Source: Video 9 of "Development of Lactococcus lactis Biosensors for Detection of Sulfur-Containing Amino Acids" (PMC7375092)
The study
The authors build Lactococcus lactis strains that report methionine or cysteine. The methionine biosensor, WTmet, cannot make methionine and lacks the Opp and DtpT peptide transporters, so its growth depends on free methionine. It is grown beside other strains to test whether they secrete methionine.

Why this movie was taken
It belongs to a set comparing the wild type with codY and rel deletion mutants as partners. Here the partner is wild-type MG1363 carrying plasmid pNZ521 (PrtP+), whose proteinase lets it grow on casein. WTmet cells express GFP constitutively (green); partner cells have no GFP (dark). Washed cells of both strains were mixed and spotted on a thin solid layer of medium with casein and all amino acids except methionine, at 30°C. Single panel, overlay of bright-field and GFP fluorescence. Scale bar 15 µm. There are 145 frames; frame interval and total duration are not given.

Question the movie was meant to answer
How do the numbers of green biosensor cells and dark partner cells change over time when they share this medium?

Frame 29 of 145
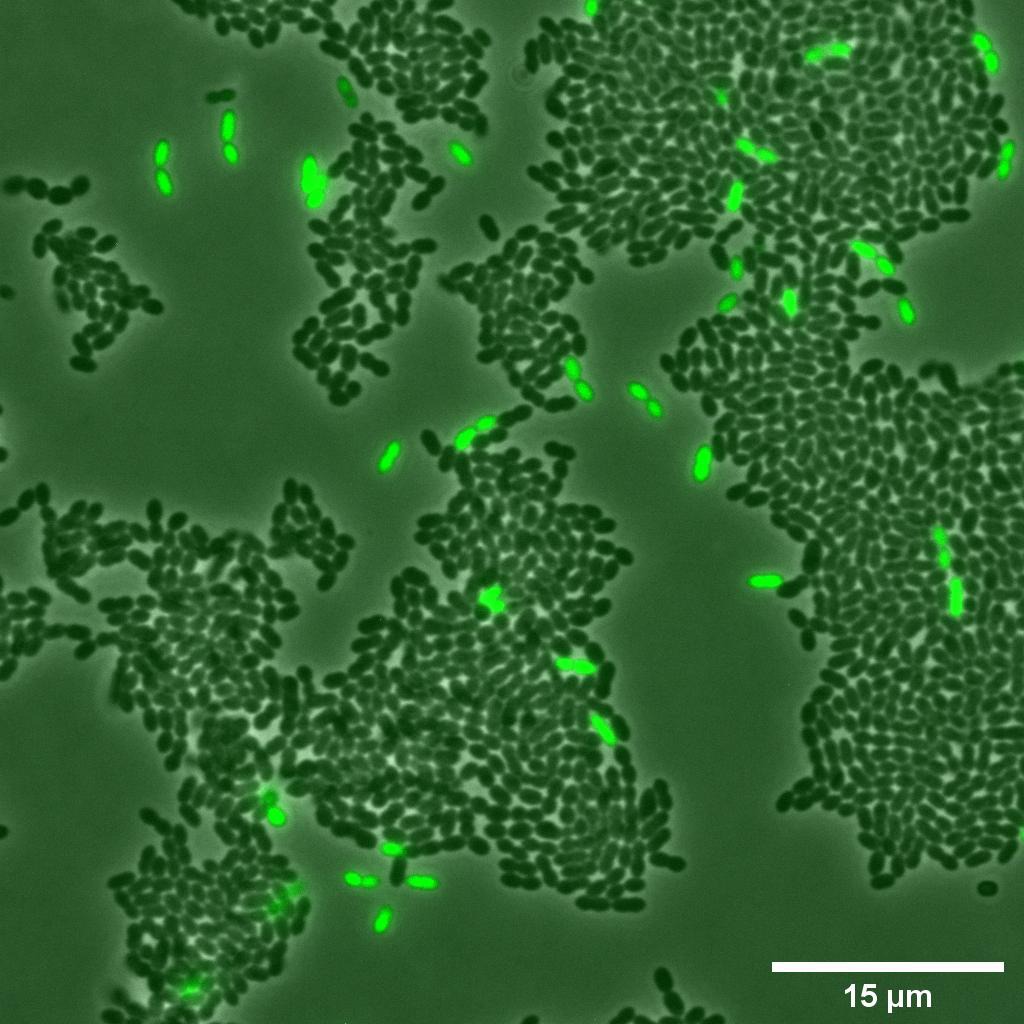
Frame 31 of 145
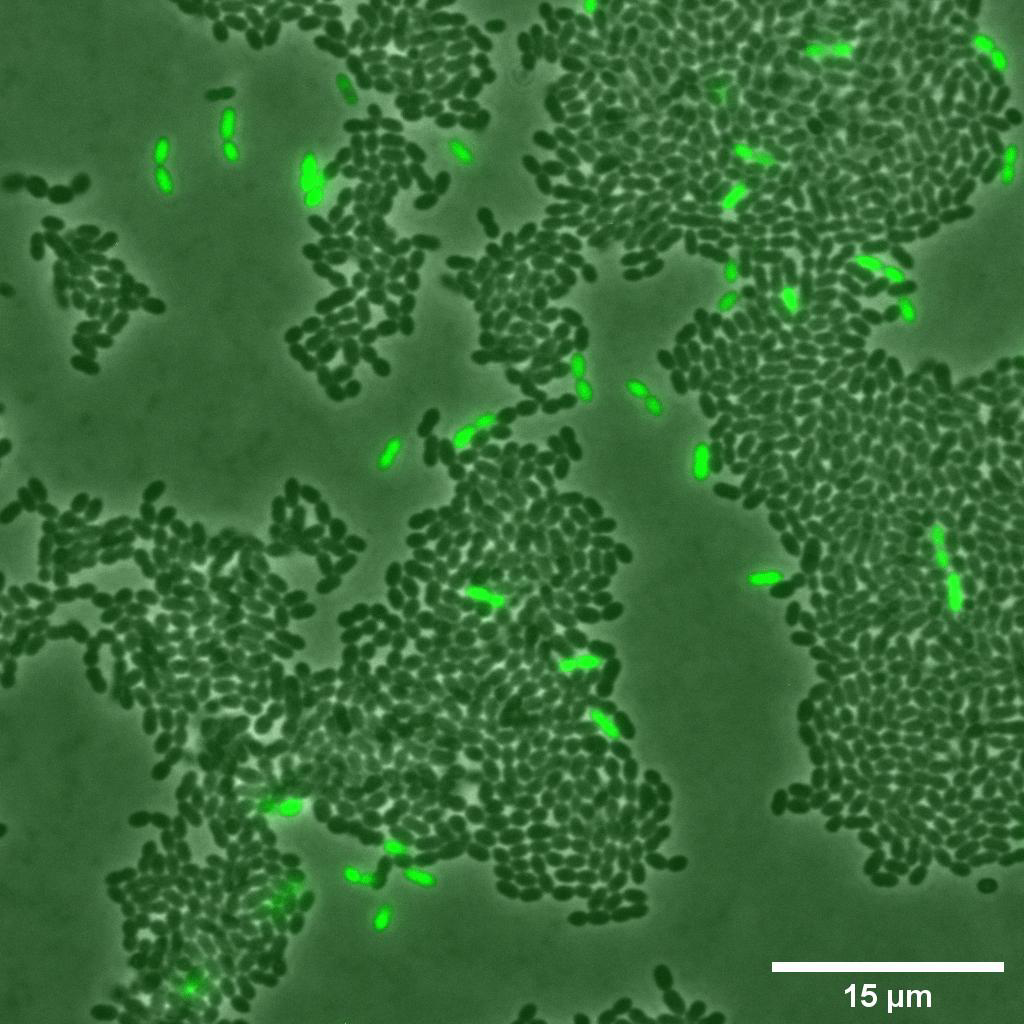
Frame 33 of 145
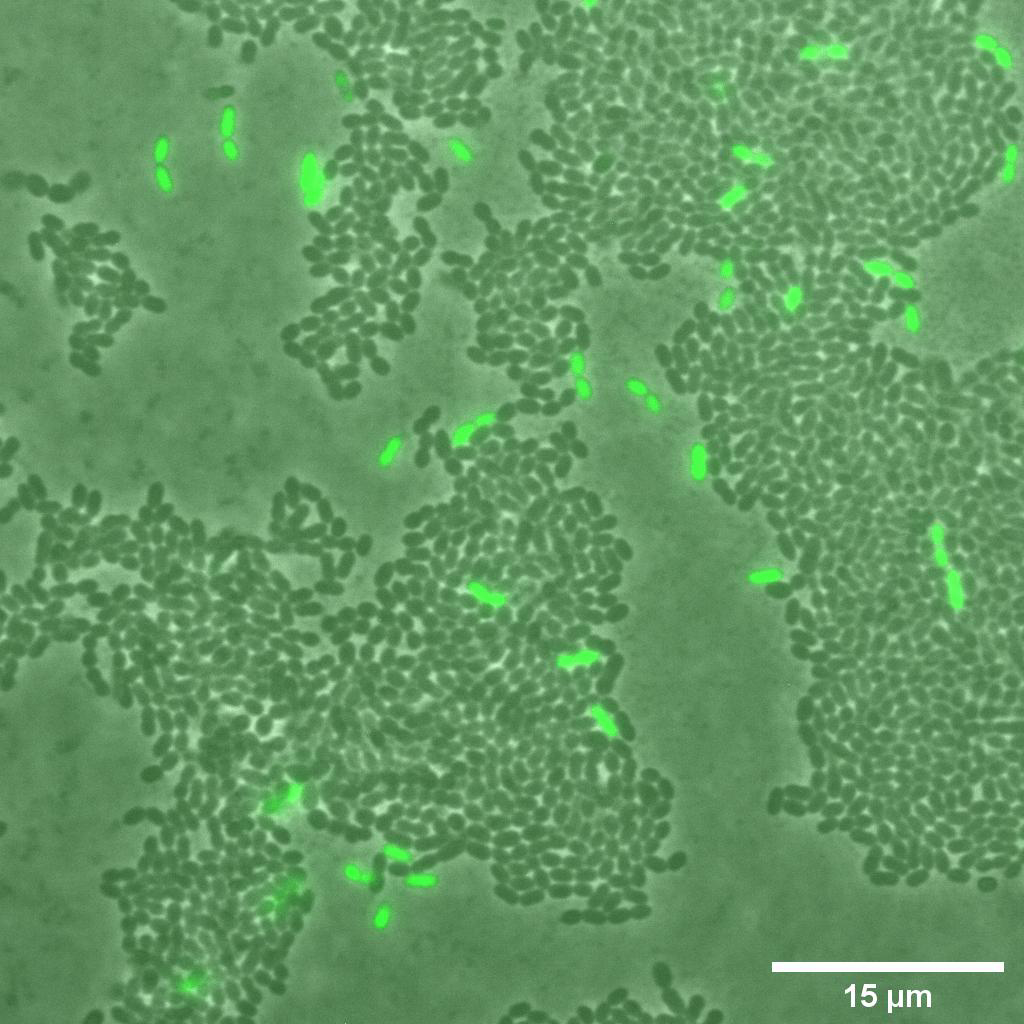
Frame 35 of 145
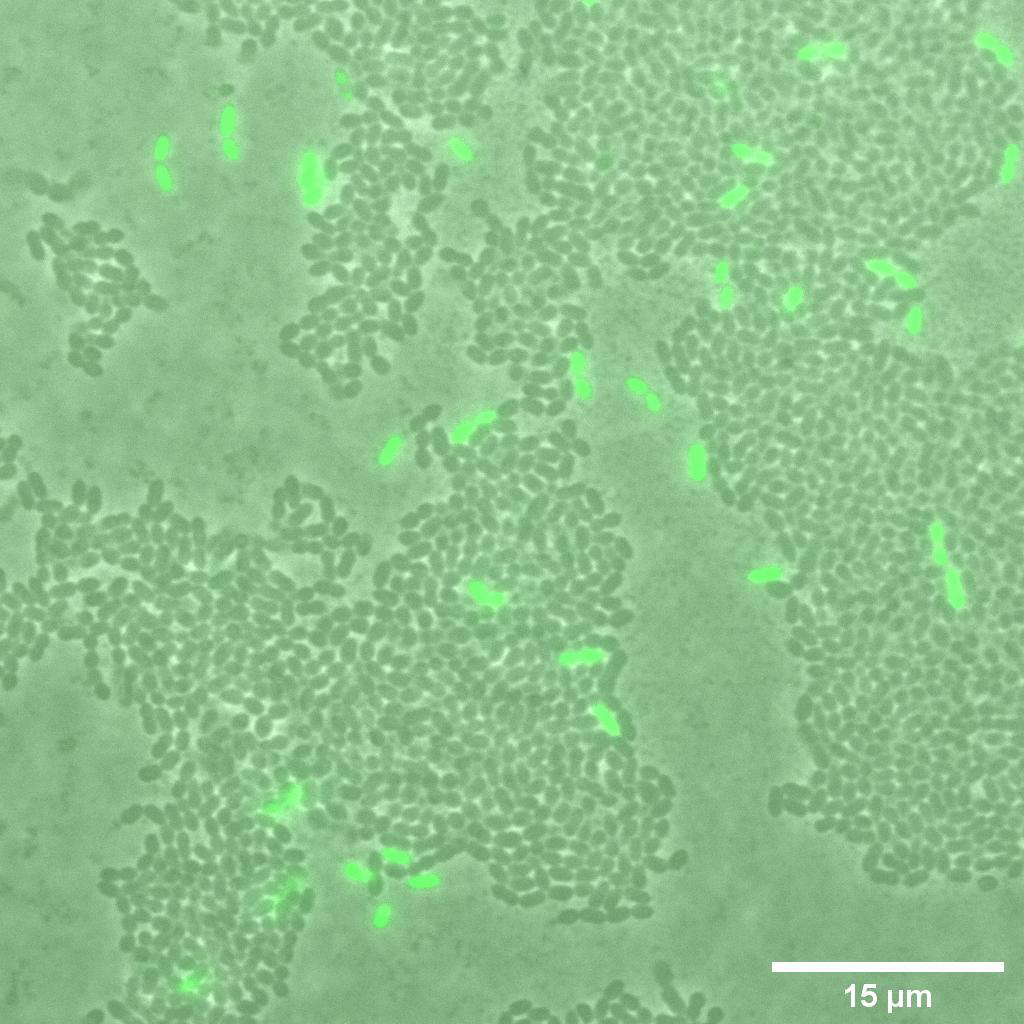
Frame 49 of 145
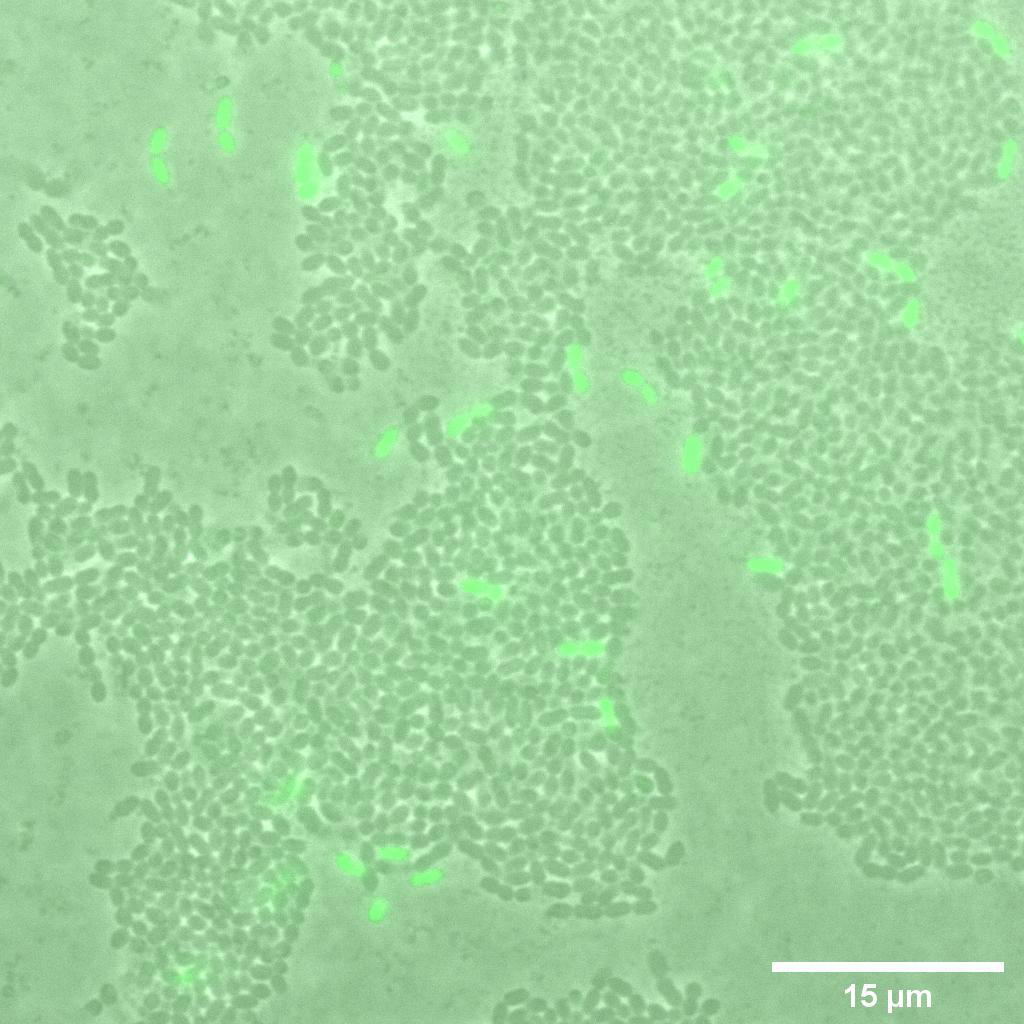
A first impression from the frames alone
Partner growth stops abruptly across the field as the casein medium turns bright and granular. Frames: MG1363 rises about fourfold between frames 1 and 15 and nearly fourfold again between 15 and 29. It then comes almost to rest within a few frames, while the medium brightens steeply and becomes grainy (frames 31-37). The small colony with free space on all sides stops together with the dense sheets, so crowding is not enough. Knowledge: lactococci make lactic acid, and casein aggregates as pH nears 4.6. Inference: the layer behaves as one well-mixed acid pool, and the medium's own optics may report the pH that stops growth. If so, the window in which the biosensor could respond to methionine closes near frame 35, so absence of later WTmet growth says little about secretion.

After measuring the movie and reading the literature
Medium clouds over as bacterial growth stops
In four of five filmed co-cultures on a thin casein gel, the whole gel turned cloudy late in growth, most likely because the bacteria's own acid curdled the casein as in ordinary milk souring, though acidity was never measured.

The tests that would prove the cause (a pH dye, buffered medium, added glucose, a dense pad without casein) do not exist in this data set. What follows separates what is seen from what is inferred.

Seen: in Movie 9 the bright-field signal of the casein pad is steady for 28 frames, then rises from 45 to about 161, mostly between frames 31 and 37. All 62 tiles scored reach half-brightness within 0.3 frame of each other. New grain appears by frame 31 and then stays in place from about frame 40. Known display faults in these files are one-frame jumps of the green offset, unlike this.

Growth ends in the same interval. Sheet expansion falls from about 0.035 per frame at 26-28 to half near 31 and under 0.005 by 34. The one isolated colony measured stops gaining area at frame 33, though its noisier motion measure runs to about 36. Crowding cannot be the sole cause. The claimed fourfold rises are really 2.2-2.5-fold, and growth was already slowing.

Clouding occurs in 4 of 5 casein co-cultures (Movie 9, SK11, rel, WW4), at coverage of about 0.5-0.7; codY, at 0.23 or less, stays clear. With 1% casein and 0.5% glucose in a sealed thin pad, acid aggregation of casein is the likely reading. It is untested: proteinase-driven aggregation remains possible, since all casein partners carry proteinase.

The idea that the optics report the pH that stops growth is only partly supported. In WW4 most slowing precedes clouding; codY slows with none; casein-free Movie 1 nearly stops with none. That is 3 of 6 movies against a strict link. Rel could not be timed well by motion.

The warning about the biosensor does not hold. Its area stays flat from frame 9 to 29, while the partner more than doubles in a clear medium; beside the rel mutant it expands about 19-fold before much clouding. The paper's 7 h snapshot matches frames about 26-28, and HPLC finds no methionine for this partner.

Figures 4 and 5, the supplement and the sections of text read acknowledge stationary phase but not clouding. The nearest opened paper, on milk agar with a pH dye, already shows shared acid in a milk-protein gel. Only the frame-by-frame timing is left as new. One practical caution: green contrast after frame 33 is clipped and should not be measured from this overlay.

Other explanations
1. Lamp, exposure or display change (about 5%): known display faults here are one-frame steps in the green offset; this is a gradual sigmoid with new lasting grain, and similar curves occur in three other movies. Not excludable without raw data for the amplitude.
2. Focus drift or condensation (about 5%): would not be expected to follow coverage or leave stable grain; cells stay visible at frames 34-45.
3. Glucose, nitrogen or amino-acid exhaustion stops growth while acid clouds the medium in parallel (about 45% for the growth part): fits WW4, codY and Movie 1, which slow before or without clouding. Untested.
4. The curd blocks growth mechanically (under 5%): slowing precedes most clouding in WW4 and begins by frames 28-29 here.
5. Crowding as the sole cause: does not explain the one isolated colony, which stops within about 3 frames of the sheets. It may contribute in sheets.
6. Proteolytic (PrtP) or calcium-driven casein aggregation without acid (about 10%): not excluded, because every casein partner is proteinase-positive and no PrtP-negative pad was filmed.

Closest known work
Nearest opened: PMC9685349 (passages), milk agar for lactic bacteria with a pH dye; agar yellows at pH 5.2 or below, and on crowded plates acid cannot be assigned to single colonies. Same: acid shared through a milk-protein gel. Differs: plate scale, no time-lapse, no growth arrest.
PMC4332360 (opened passages): review; lactic bacteria drop pH below 5.3 in cheese or 4.6 in fermented milk within 4-8 h. Same: acid and its timescale. Differs: bulk dairy.
PMC7375092 (opened): the source; same movie, reports stationary phase, silent on clouding in the parts read.
PMC4415405 (abstract only): diffusion of solutes in L. lactis colonies in model cheese.
PMC7058034 (abstract only): methionine uptake in auxotrophic L. lactis.
Left as new: only the frame-by-frame timing of clouding against growth on a microscope pad. Acid precipitation of casein near pH 4.6 and self-acidification by L. lactis are established knowledge, not tested here.

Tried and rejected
Texture-envelope coverage fails once rel turns turbid and includes halo, so I used eroded coverage and motion divergence. Motion divergence was noisy before frame 54 in rel (negative at 27, 36, 39 and 51, missing at 42-48) and unusable at 22-26 in SK11; growth before clouding there rests on coverage and green area. Small-colony divergence was too noisy before frame 29 (negative values) and was replaced by area, whose threshold crosses the brightness change and may be biased at 31-35. GFP loss after frame 33 rejected because of clipping. Scale-bar constancy is uninformative, being saturated. Movie 1 rejected as a casein-free control because too sparse.

